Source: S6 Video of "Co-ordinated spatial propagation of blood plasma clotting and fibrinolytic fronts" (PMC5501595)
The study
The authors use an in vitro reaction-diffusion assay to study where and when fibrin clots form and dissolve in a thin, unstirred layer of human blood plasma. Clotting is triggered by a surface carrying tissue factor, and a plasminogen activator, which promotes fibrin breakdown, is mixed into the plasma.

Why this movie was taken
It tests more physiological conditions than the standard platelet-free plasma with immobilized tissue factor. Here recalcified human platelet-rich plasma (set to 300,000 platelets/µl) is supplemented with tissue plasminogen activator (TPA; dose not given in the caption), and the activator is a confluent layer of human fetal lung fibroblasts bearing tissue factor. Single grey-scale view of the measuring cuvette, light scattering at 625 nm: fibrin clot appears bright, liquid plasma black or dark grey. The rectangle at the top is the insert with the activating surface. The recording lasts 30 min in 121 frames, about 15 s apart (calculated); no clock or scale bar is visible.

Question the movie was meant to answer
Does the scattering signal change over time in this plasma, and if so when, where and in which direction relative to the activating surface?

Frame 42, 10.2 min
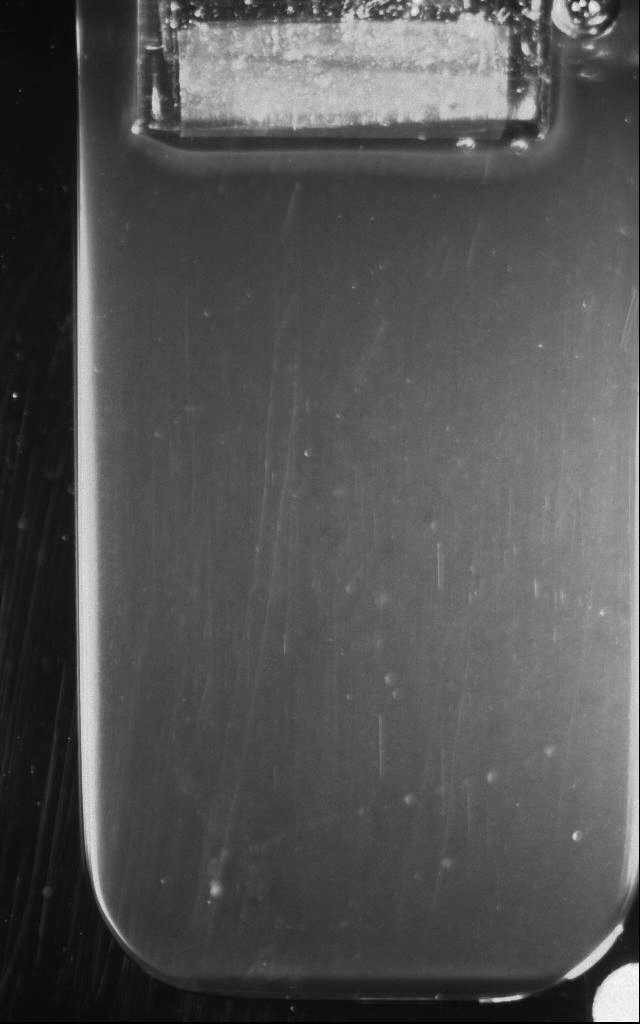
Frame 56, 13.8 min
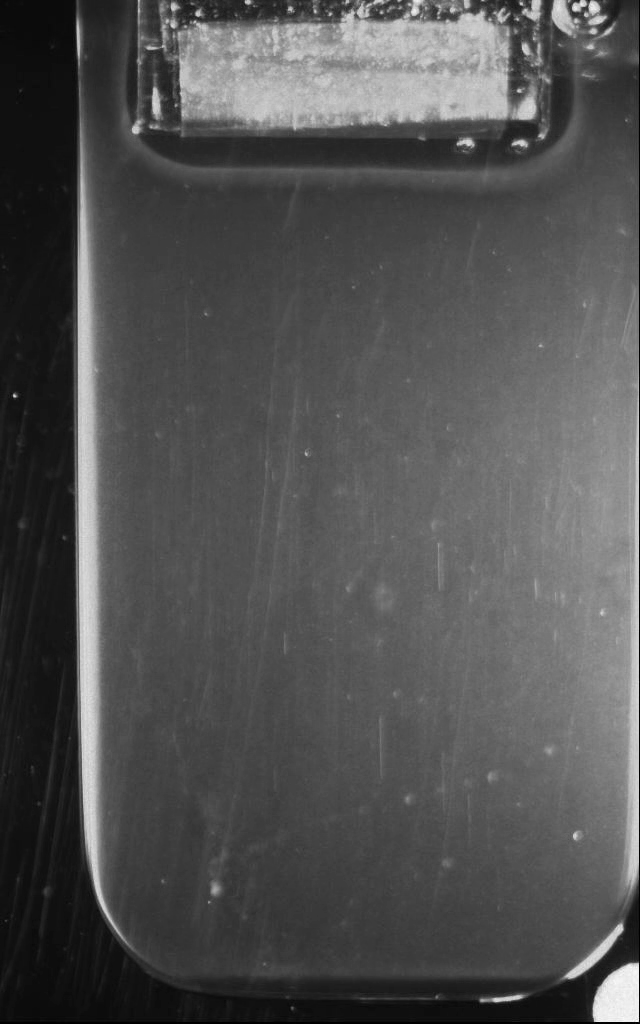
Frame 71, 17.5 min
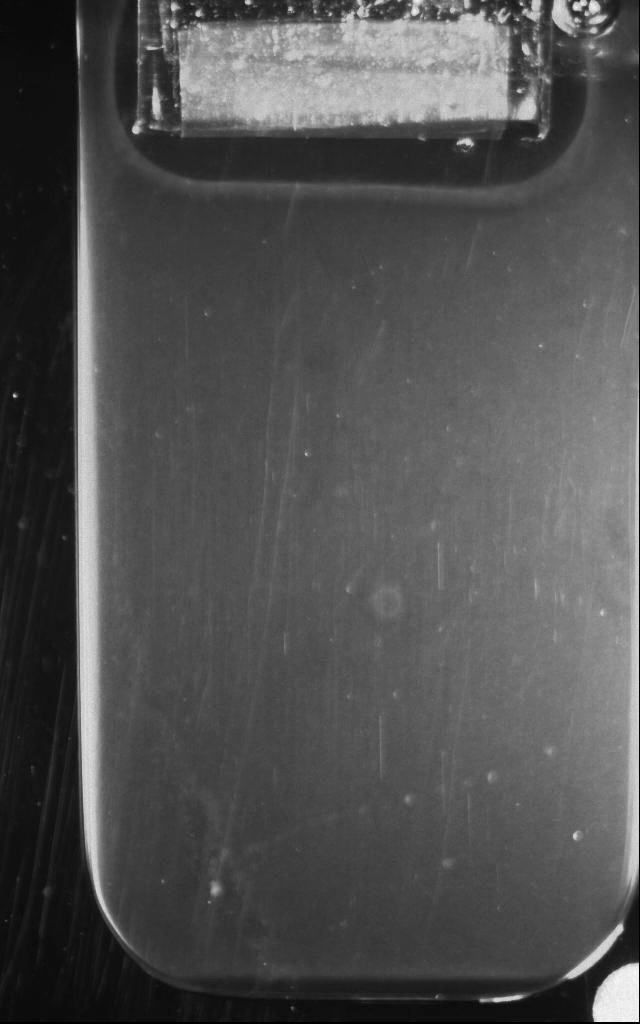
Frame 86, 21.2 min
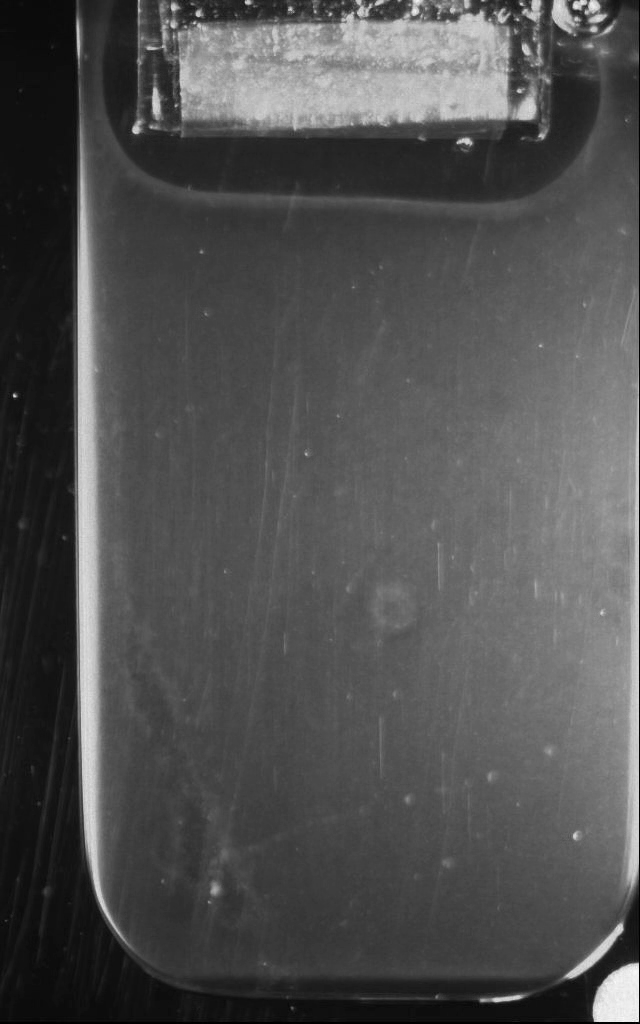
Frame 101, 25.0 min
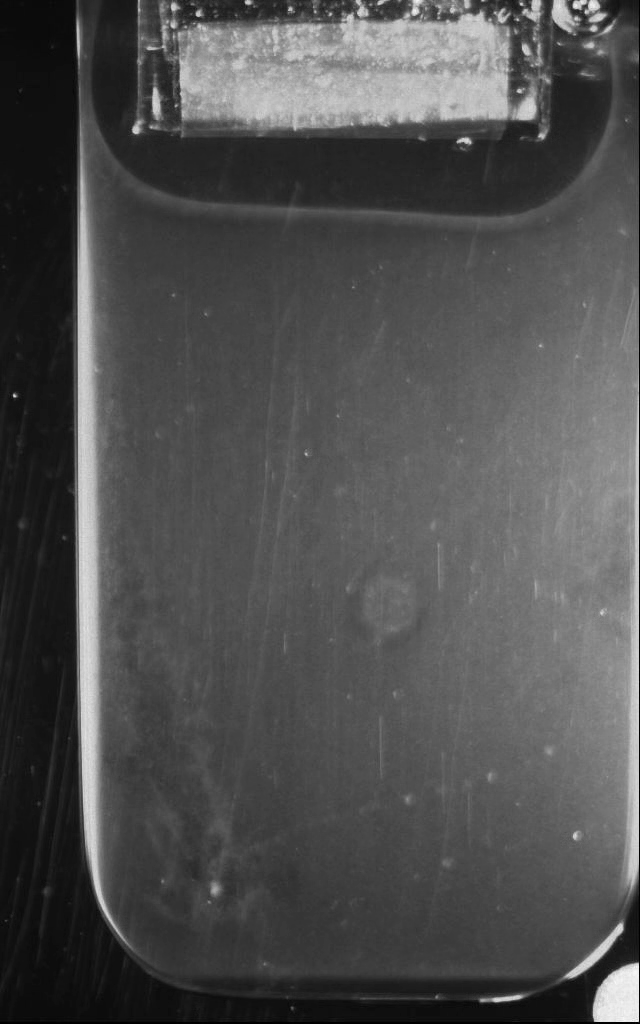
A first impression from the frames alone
Fibrin persists only as a detached band that travels away from the cells for over 20 min, with lysis close behind clotting. Seen: the clot loses its cell-side part at about 7.5-8.5 min, and the remaining band keeps advancing to 30 min while a dark zone widens behind it. It neither stops, dissolves completely, nor grows into an attached clot. Known: fibrin strongly accelerates plasminogen activation by TPA, so each new layer can seed its own lysis after a delay. Inference: thrombin-driven clotting followed by fibrin-triggered lysis acts as a travelling pulse, even with platelets and living tissue-factor cells present. An advancing outer edge argues against simple contraction.

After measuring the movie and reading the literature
Detached travelling fibrin band is the paper's result
In platelet-rich plasma containing a clot-dissolving drug, clot forms outward from tissue-factor cells while dissolving from behind, leaving a thin moving band; it is seen in all five drug-treated movies and is the paper's own main result.

Tests the mechanism needs were not available: no platelet-rich plasma over fibroblasts without TPA, no plasmin or contraction block, no enzyme or fibrin label. What follows separates the seen from the inferred.

Seen: fibrin forms at the fibroblast-covered insert within two minutes, loses its cell-side part at about 8-9 min, and continues as a thin band that moves away until the recording ends. Its outer edge goes from 25 to 95 px below the insert between 10 and 30 min, and its inner edge from 9 to 85 px. Lysis is first faster than growth (5.15 against 4.16 px/min), then equal (3.21 against 3.19). Fixed scratches and a nearly flat far field rule out drift.

It is not a steady pulse. Width falls from 16 to about 10 px and integrated excess from 483 to 96 at 26 min, with a slight rise to 126 at 30 min.

The detached band appears in 5 of 5 movies with TPA, with or without platelets or living cells, and in 0 of 1 without TPA, where the clot stays attached. That control is a heparin-treated patient's plasma. Detachment in 3 of 3 platelet-free movies argues against contraction as the main cause. Thrombin-driven clotting followed by fibrin-triggered plasmin is the best explanation, but it is inferred.

This is the paper's central result. PMC5501595 describes two co-ordinated fronts, detachment and thrombin/plasmin waves, cites this very movie for the same outcome, plots a detached, shrinking band in Fig. 1B, simulates one in Fig. 2B and shows the sister conditions in Fig. 3. The supplementary picture of this experiment could not be displayed; its caption was read.

One leftover: in 2 of 2 platelet-rich movies the wake ends at 58-68% of the pre-clot brightness, against 97-106% in 3 of 3 platelet-free movies. Dissolving fibrin should only restore the starting level, so other scatterers, probably platelets, have been lost. Against over-reading it: within about 6-14 px of the insert platelet-free movies darken as well, platelet-free plasma has little scatter to lose, and thrombin-induced platelet clumping is ordinary. It is a caveat on reading scatter as fibrin, not a discovery. Novelty of the submitted finding: none.

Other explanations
1. Platelet contraction detaches the clot. Against: the outer edge advances, and 3 of 3 platelet-free TPA movies (S2, S3, S5) detach too. No blebbistatin control, so a minor part in platelet-rich plasma is open. About 4% as main cause.
2. Imaging artefact. Against: fixed scratches, far-field residual -1.6, attached clot in S1. Under 1%.
3. Fibroblast urokinase drives lysis. Against: the same pattern in 3 of 3 TPA movies without fibroblasts (S2-S4); the authors argue that uPA release is very low. It is not excluded that cells shorten the delay. About 2% as main cause.
4. Fibrin remains in the dark zone but scatters less. Untested: no labelled fibrin. Platelet-free wakes return to 97-106% of the pre-clot level, which fits dissolved fibrin but does not prove it. About 4%.

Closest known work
PMC5501595 (source, opened): the same movie, observation and explanation. Left as new for the submitted finding: nothing beyond edge and band measurements of this movie.
PMC5547096 (opened, passages): front-like lysis when TPA is added at the edge of a preformed clot; no simultaneous clotting.
PMC12283144 (opened, passages): platelet-containing plasma, lysis starts in dense fibrin at activated platelets and spreads outward; microscopic, labelled fibrinogen and plasminogen, no detached macroscopic band.
PMC11427729 (abstract opening only): PRP versus PFP clotting and lysis by turbidimetry and confocal.

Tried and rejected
An unrestricted band finder locked onto the insert edge after 24 min; replaced by a search below the insert. The outer half-maximum edge before about 8 min in S6 is set by the bright rim and was not used for speed.
'Platelets are ploughed forward into the band' is not supported: net strip signal over 0-200 px falls from +967 (10 min) to -1282 (30 min) in S6 and from +1117 to -2190 in S4; scatter need not be conserved on clumping, so this is not decisive.
Dimming ahead of the front: about 5 px ahead -1.4 to -8.3 in S6 but +0.1 to -4.0 in S4, mixed with uneven background dimming; not claimed.
Temporal texture was confounded by band edges and compression. One S4 strip has an uneven far field (sd 3.8) and one S3 strip 2.8. Seeds of clotting in the bulk appear in several movies and were not analysed. Eight title-and-abstract searches found nothing closer than the source.

